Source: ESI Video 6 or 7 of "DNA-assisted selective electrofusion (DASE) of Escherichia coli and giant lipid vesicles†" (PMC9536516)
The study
The authors make giant spheroplasts from E. coli HST08 by removing the outer membrane and cell wall and growing them in penicillin G. They mix these with synthetic DOPC giant vesicles and test ways of pairing the two before an electric pulse.

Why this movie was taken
It shows the Linker DNA condition (label L-DASE). Spheroplasts and vesicles carry complementary cholesterol-anchored DNA Linkers and were mixed for 2 hours; no AC field is used. A DC pulse (50 µs, 600 V per mm) is given at about time 0. Red is FM4-64 (spheroplast cytoplasmic membrane), blue is SYTO41 (spheroplast nucleoid), green is TopFluor Cholesterol (vesicle membrane). Single-panel spinning-disk confocal view, apparently the 100x objective, in a field chosen by hand. The clock runs from 0.00 to 6.12 s, about 0.34 s per frame. Scale bar 5 µm.

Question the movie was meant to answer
What happens to the spheroplasts and vesicles, their membranes and the nucleoid dye, after the pulse?

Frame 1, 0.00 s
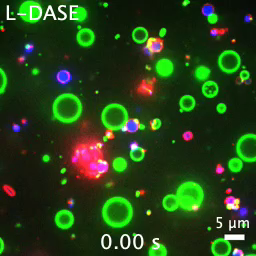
Each giant spheroplast is an E. coli cell stripped to its cytoplasmic membrane. Without a wall it cannot divide normally or hold a rod shape, so it rounds up around its nucleoid DNA. Its partners are DOPC vesicles, simple bilayers with no proteins. The cholesterol-anchored DNA strands insert into both membranes and hybridise, holding them close, but tethering alone should not merge them. The pulse tests whether tethered pairs fuse. At 600 V per mm, a fully charged vesicle 6 µm across would feel nearly 3 V at its poles, above the roughly 1 V that typically porates bilayers; pores at a contact could join the membranes or simply rupture one partner.

At time 0 the membranes look intact and pairing is patchy. A spheroplast about 3.5 µm wide, its FM4-64 rim enclosing SYTO41-stained DNA, touches a vesicle of about 6.5 µm and carries smaller vesicles. TopFluor overlaps FM4-64 at such contacts, consistent with docking, though blur or dye exchange could contribute. The large vesicle's lumen lacks evident SYTO41, so there is no sign of content mixing. Many vesicles remain unpaired, some spheroplasts are clumped, and one rod-shaped cell apparently escaped conversion. Whether the pulse has already fired cannot be told from this frame.

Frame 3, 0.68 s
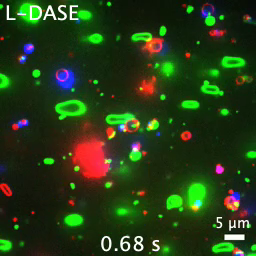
The pulse fires during this frame. TopFluor and SYTO41 show a changed field, but the FM4-64 rims still sit in their pre-pulse places and focus, so the channels were probably recorded in turn with FM4-64 first. These intact rims therefore say little about how spheroplast membranes took the field, and their overlap with the vesicles here is unreliable. The bare DOPC vesicles stretch along one shared axis, as expected from electrical stress on thin bilayers, many to about twice their width. The docked vesicle becomes a tube about 7 µm long and 3 µm wide, so it has probably lost volume through pores. Other vesicles shrink, blur out of focus or disappear.

DNA begins to leave the spheroplasts. Around a solitary one, a SYTO41 cloud about 6 µm wide spills to one side. Free dye would probably disperse within this interval, so the cloud is more likely stained DNA pushed out through a pore and unfolding. The docked spheroplast loses most of its SYTO41 signal, and a weak signal now grades into the near end of the docked tube, fading toward its far end; unpaired stretched vesicles show none. This is the first hint of DNA entering a vesicle, though a cloud lying over the tube could look the same. The clump's SYTO41 dims and blurs together, so its loss is uncertain.

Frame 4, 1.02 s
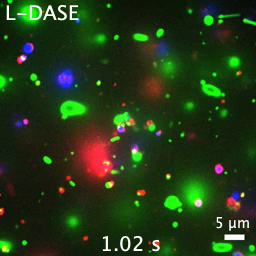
The 50 µs pulse is long over, but the focal plane has now shifted, blurring the clump and several spheroplasts together, so shapes must be read with care. The vesicles stop sharing one axis: some round up or tilt, and the large unpaired one shortens from about 8 to 7 µm into a teardrop with less visible lumen. In other giant vesicles, pores reseal and pulse-driven stretching relaxes within about 10 ms (PMC6544639). This slower change is therefore more likely slack membrane settling, partly seen off-centre, than elastic recoil or pores still open.

The docked vesicle goes from a 7 µm tube to a lobed body about 4.5 by 3 µm, and SYTO41 over it is two to three times that over unpaired vesicles, which fits DNA lying inside or against it. In place of its partner's FM4-64 ring there is only a small patch where FM4-64 and TopFluor overlap. That spheroplast may have collapsed or partly merged, but the focal shift could also hide the ring. A second, much smaller spheroplast at the same contact, about 2 µm across, still has an FM4-64 ring around its SYTO41, so contact has not emptied every cell.

Beside the solitary spheroplast, the SYTO41 cloud persists at about 6 µm, now overlapping the blurred FM4-64 membrane. Its failure to disperse supports expelled DNA over free dye.

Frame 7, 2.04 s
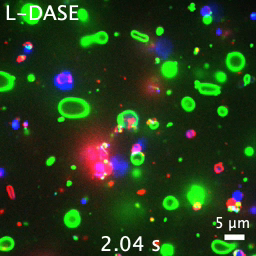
DNA keeps emerging beside the large clump. From 1.02 to 1.70 s, while the focus is nearly steady, SYTO41 at the clump's edge roughly doubles in brightness, and at 2.04 s a cloud about 6 by 4.5 µm lies there. Part of that final gain comes from refocusing: vesicles across the field regain open lumens within this one frame, too abruptly for simultaneous resealing and swelling. The small blurred bodies seen just before were therefore largely off-plane sections. Most DOPC bilayers survived as closed outlines, though the large unpaired vesicle is still oval, about 8 by 5 µm.

The docked pair now looks different from the pre-pulse pair. A vesicle outline about 5 µm across surrounds an irregular mass of FM4-64 membrane, with SYTO41 in its lumen well above the level in unpaired vesicles. This is the best evidence yet for fusion, with spheroplast membrane and some DNA entering a shared compartment, but a collapsed spheroplast lying over or under the vesicle could look similar.

The SYTO41 cloud beside the solitary spheroplast also persists. Dye confined this long supports expelled, unfolded nucleoid DNA, so some spheroplasts probably lost their DNA outside rather than delivering it to a vesicle.

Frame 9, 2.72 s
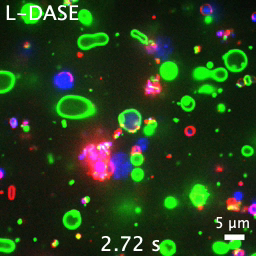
The docked pair now reads as a fused compartment holding the spheroplast's DNA. SYTO41 spreads through the lumen, about five times the level outside, and stops at the vesicle wall. FM4-64 forms bright patches along one side of that wall and a thin line around the rest. Before the pulse, after two hours of mixing, the vesicle wall carried little FM4-64 away from the contact, and unfused vesicles still show almost none, so slow dye exchange is an unlikely source; spheroplast lipid has probably flowed into the DOPC bilayer. The patches may be folded, protein-rich or merely attached fragments. Neighbouring lumens lack SYTO41, so general haze is unlikely, though a DNA cloud lying over the vesicle remains possible. The focal plane is still drifting, so the central FM4-64 mass at 2.04 s was probably wall membrane seen off-plane.

Contact did not guarantee transfer. Just below, a spheroplast remnant touches a vesicle, yet most of its SYTO41 lies outside both. The cloud beside the clump has lengthened to about 7.5 by 5 µm, as an unfolding nucleoid would, while the solitary spheroplast's stays near 6 µm.

One small spheroplast, under 3 µm across, still has a closed FM4-64 ring around its SYTO41. Induced voltage scales with radius, which may have spared it.

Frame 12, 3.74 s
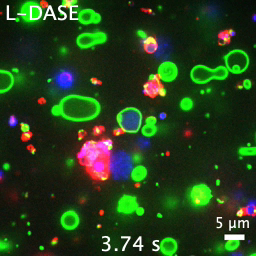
The fused compartment keeps its DNA. SYTO41 now fills the lumen more evenly without dimming, still stopping at the wall and at a TopFluor-rich pocket on one side, probably a smaller vesicle trapped or pressed against it. That sharp boundary makes an overlying cloud less likely and fits DNA spreading inside a closed membrane, though free dye could contribute.

The wall's FM4-64 patches fade stepwise, but a thin FM4-64 line remains around the whole TopFluor rim, well above the trace on unfused vesicles. Spheroplast lipid has therefore probably mixed into the DOPC bilayer, although some patches may simply have left the moving focal plane.

Expelled DNA elsewhere keeps spreading but slows: the cloud beside the clump is now about 8 by 5.5 µm, nearly twice its area at 2.04 s, and dimmer at its centre, as expected of a nucleoid unfolding in the open. Farther off, another spheroplast about 3.5 µm across comes back into focus as an FM4-64 ring with overlapping TopFluor, still holding some SYTO41, beside its own faint cloud. Losing DNA therefore need not destroy the membrane; it may have resealed, and may have gained vesicle lipid at its contact, but one optical section cannot show a closed surface.

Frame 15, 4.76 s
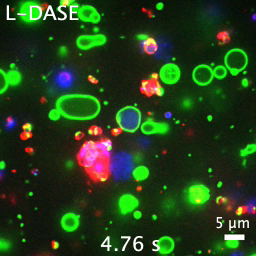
The bare vesicles are still settling into new shapes about 4 s after the pulse, far slower than elastic recoil. One dumbbell's neck narrows steadily over about 1 s, until its lobes become two round bodies, about 5 and 3.5 µm across, still touching. This lipid bilayer has no division proteins, so excess membrane and curvature, perhaps biased by the DNA anchors on its outer face, probably closed the neck. A hairline tether or an off-plane neck could remain, so scission is unproven. The large unpaired vesicle stays oblong, now about 11 by 6 µm, consistent with surplus area rather than return to a sphere.

The fused compartment changes little: its outline is slightly rounder, about 6 µm across, and SYTO41 still fills the lumen up to the wall. This supports a stably closed membrane holding DNA, although loss over minutes cannot be excluded. Expelled clouds beside the spheroplasts and clump also barely spread, as expected of large, unfolded DNA.

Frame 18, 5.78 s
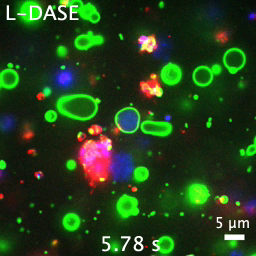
The fused compartment still holds the spheroplast's DNA: SYTO41 fills its lumen and stops at a smoother wall, about 6 µm across. The expelled DNA beside the clump also stays in place, its cloud barely changed.

The slack bare vesicles keep changing shape. Beside the fused compartment, a waisted vesicle becomes a straight capsule about 7.5 µm long. Its neck may have reopened, though tilt could hide it, so necks need not go on to scission. The two bodies from the earlier dumbbell remain in contact, the smaller shifting about 1 µm and partly leaving the plane. A lipid tether could hold them, leaving division unproven. The large oblong vesicle becomes egg-shaped, while the knob at its end is a small vesicle that approached from outside, not a new bud.

The upper spheroplast's ring becomes an irregular FM4-64 and TopFluor mass as focus shifts. The ring may therefore have been one section through folded membrane and attached vesicles, so its resealing stays unproven.

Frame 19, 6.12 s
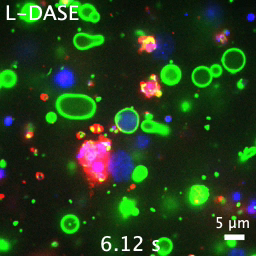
The fused compartment ends the movie with its DNA still inside: SYTO41 fills most of the lumen and stops at a wall about 6 µm across, except where the TopFluor-rich pocket displaces it. A thin FM4-64 line still runs around that wall, so spheroplast membrane dye stays in the vesicle bilayer too. Retention for several seconds argues for a closed membrane, though says nothing about whether the genome still works.

Fusion is not the only outcome. The cloud beside the clump stays roughly 8 by 6 µm, so expelled DNA remains condensed or entangled; in cells, bound proteins and RNA help hold the nucleoid together (PMC6907758). A fainter cloud near the fused compartment shows again as focus shifts, so its earlier fading was not loss. SYTO41 also overlaps FM4-64 inside the clump and a nearby small spheroplast mass, so these cells probably kept some DNA. One vesicle, about 5 µm across, carries FM4-64 patches without evident SYTO41, probably attached or merged membrane without DNA transfer.

The slack vesicles still fluctuate: the oblong one evens into an oval and the capsule tilts. The dumbbell's smaller body shows a closed outline again, still touching its partner, so a hidden tether remains possible.

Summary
Giant spheroplasts keep the *E. coli* nucleoid behind a single cytoplasmic membrane, and DNA Linkers hold that membrane against DOPC vesicles until a pulse can porate both. At 0.00–0.34 s the pairs are docked, with SYTO41 confined to the spheroplasts. The pulse falls within the 0.68 s frame: TopFluor and SYTO41 have changed while FM4-64 still shows the pre-pulse scene. Vesicles elongate along a shared axis, some spheroplasts release SYTO41 clouds, probably unfolding nucleoid DNA, and weak SYTO41 appears at the contact end of the docked vesicle. A focus shift hides much of the field until about 2.04 s.

By 2.72 s the central pair has become one compartment. SYTO41 fills its lumen, and FM4-64 lines the whole wall, brightest in patches on one side. The patches fade by 3.74 s but a thin FM4-64 line persists with TopFluor, and SYTO41 evens out and stays inside until 6.12 s. Other spheroplasts do not share this fate: the cloud beside the large clump nearly doubles in area from 2.04 to 3.74 s, then holds, outside any vesicle. Bare vesicles change shape for seconds, far longer than the 50 µs pulse, so slack membranes keep moving long after the field.

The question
The movie answers partly. After the pulse, at least one docked pair probably fuses: spheroplast membrane joins the vesicle wall and nucleoid dye enters its lumen. The 0.00 s frame shows the separate partners, 2.72 s the joined state, and 4.76 and 6.12 s the retained SYTO41. Unfused vesicles lack the dye and have almost no FM4-64 rim, which argues against general haze or slow dye exchange.

The joining step itself was hidden by defocus and by the channels being recorded at different moments, and a single plane cannot exclude every overlap. Elsewhere, nucleoid dye is expelled (2.04–6.12 s) or FM4-64 and TopFluor overlap without visible transfer. With no unlinked or unpulsed comparison inside it, this one chosen field cannot show what the Linkers contribute or how often fusion occurs.

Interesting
1. Expelled clouds behave differently. The one beside the clump spreads from about 6 by 4.5 to 8 by 5.5 µm and then stops; the solitary spheroplast's stays near 6 µm. Nucleoids may unfold to a limit set by bound proteins, entanglement or tethering at the pore. The different spread is measured, though focus drift may contribute; the cause is a guess. Labelled loci or HU-GFP, DNase and gentle flow would test it.

2. The large "bare" vesicle grows from about 7 µm round to about 11 by 6 µm. If symmetric about its long axis, it gained roughly 20% in both area and volume, which volume loss alone cannot explain. It may have merged with another vesicle, although the first section may have missed its equator. Low confidence; two vesicle colours and fast z-stacks would decide.

3. Measured along the wall, the partners were about 6.0 and 3.15 µm across and the fused compartment reaches about 6.3 µm. That matches adding their volumes (6.3 µm) better than adding their membrane areas (6.8 µm), so roughly 15% of the membrane may be surplus, sitting in folds or the side pocket, or shed. Low to moderate confidence from one plane; z-stacks with a tagged inner-membrane protein would show where it goes.

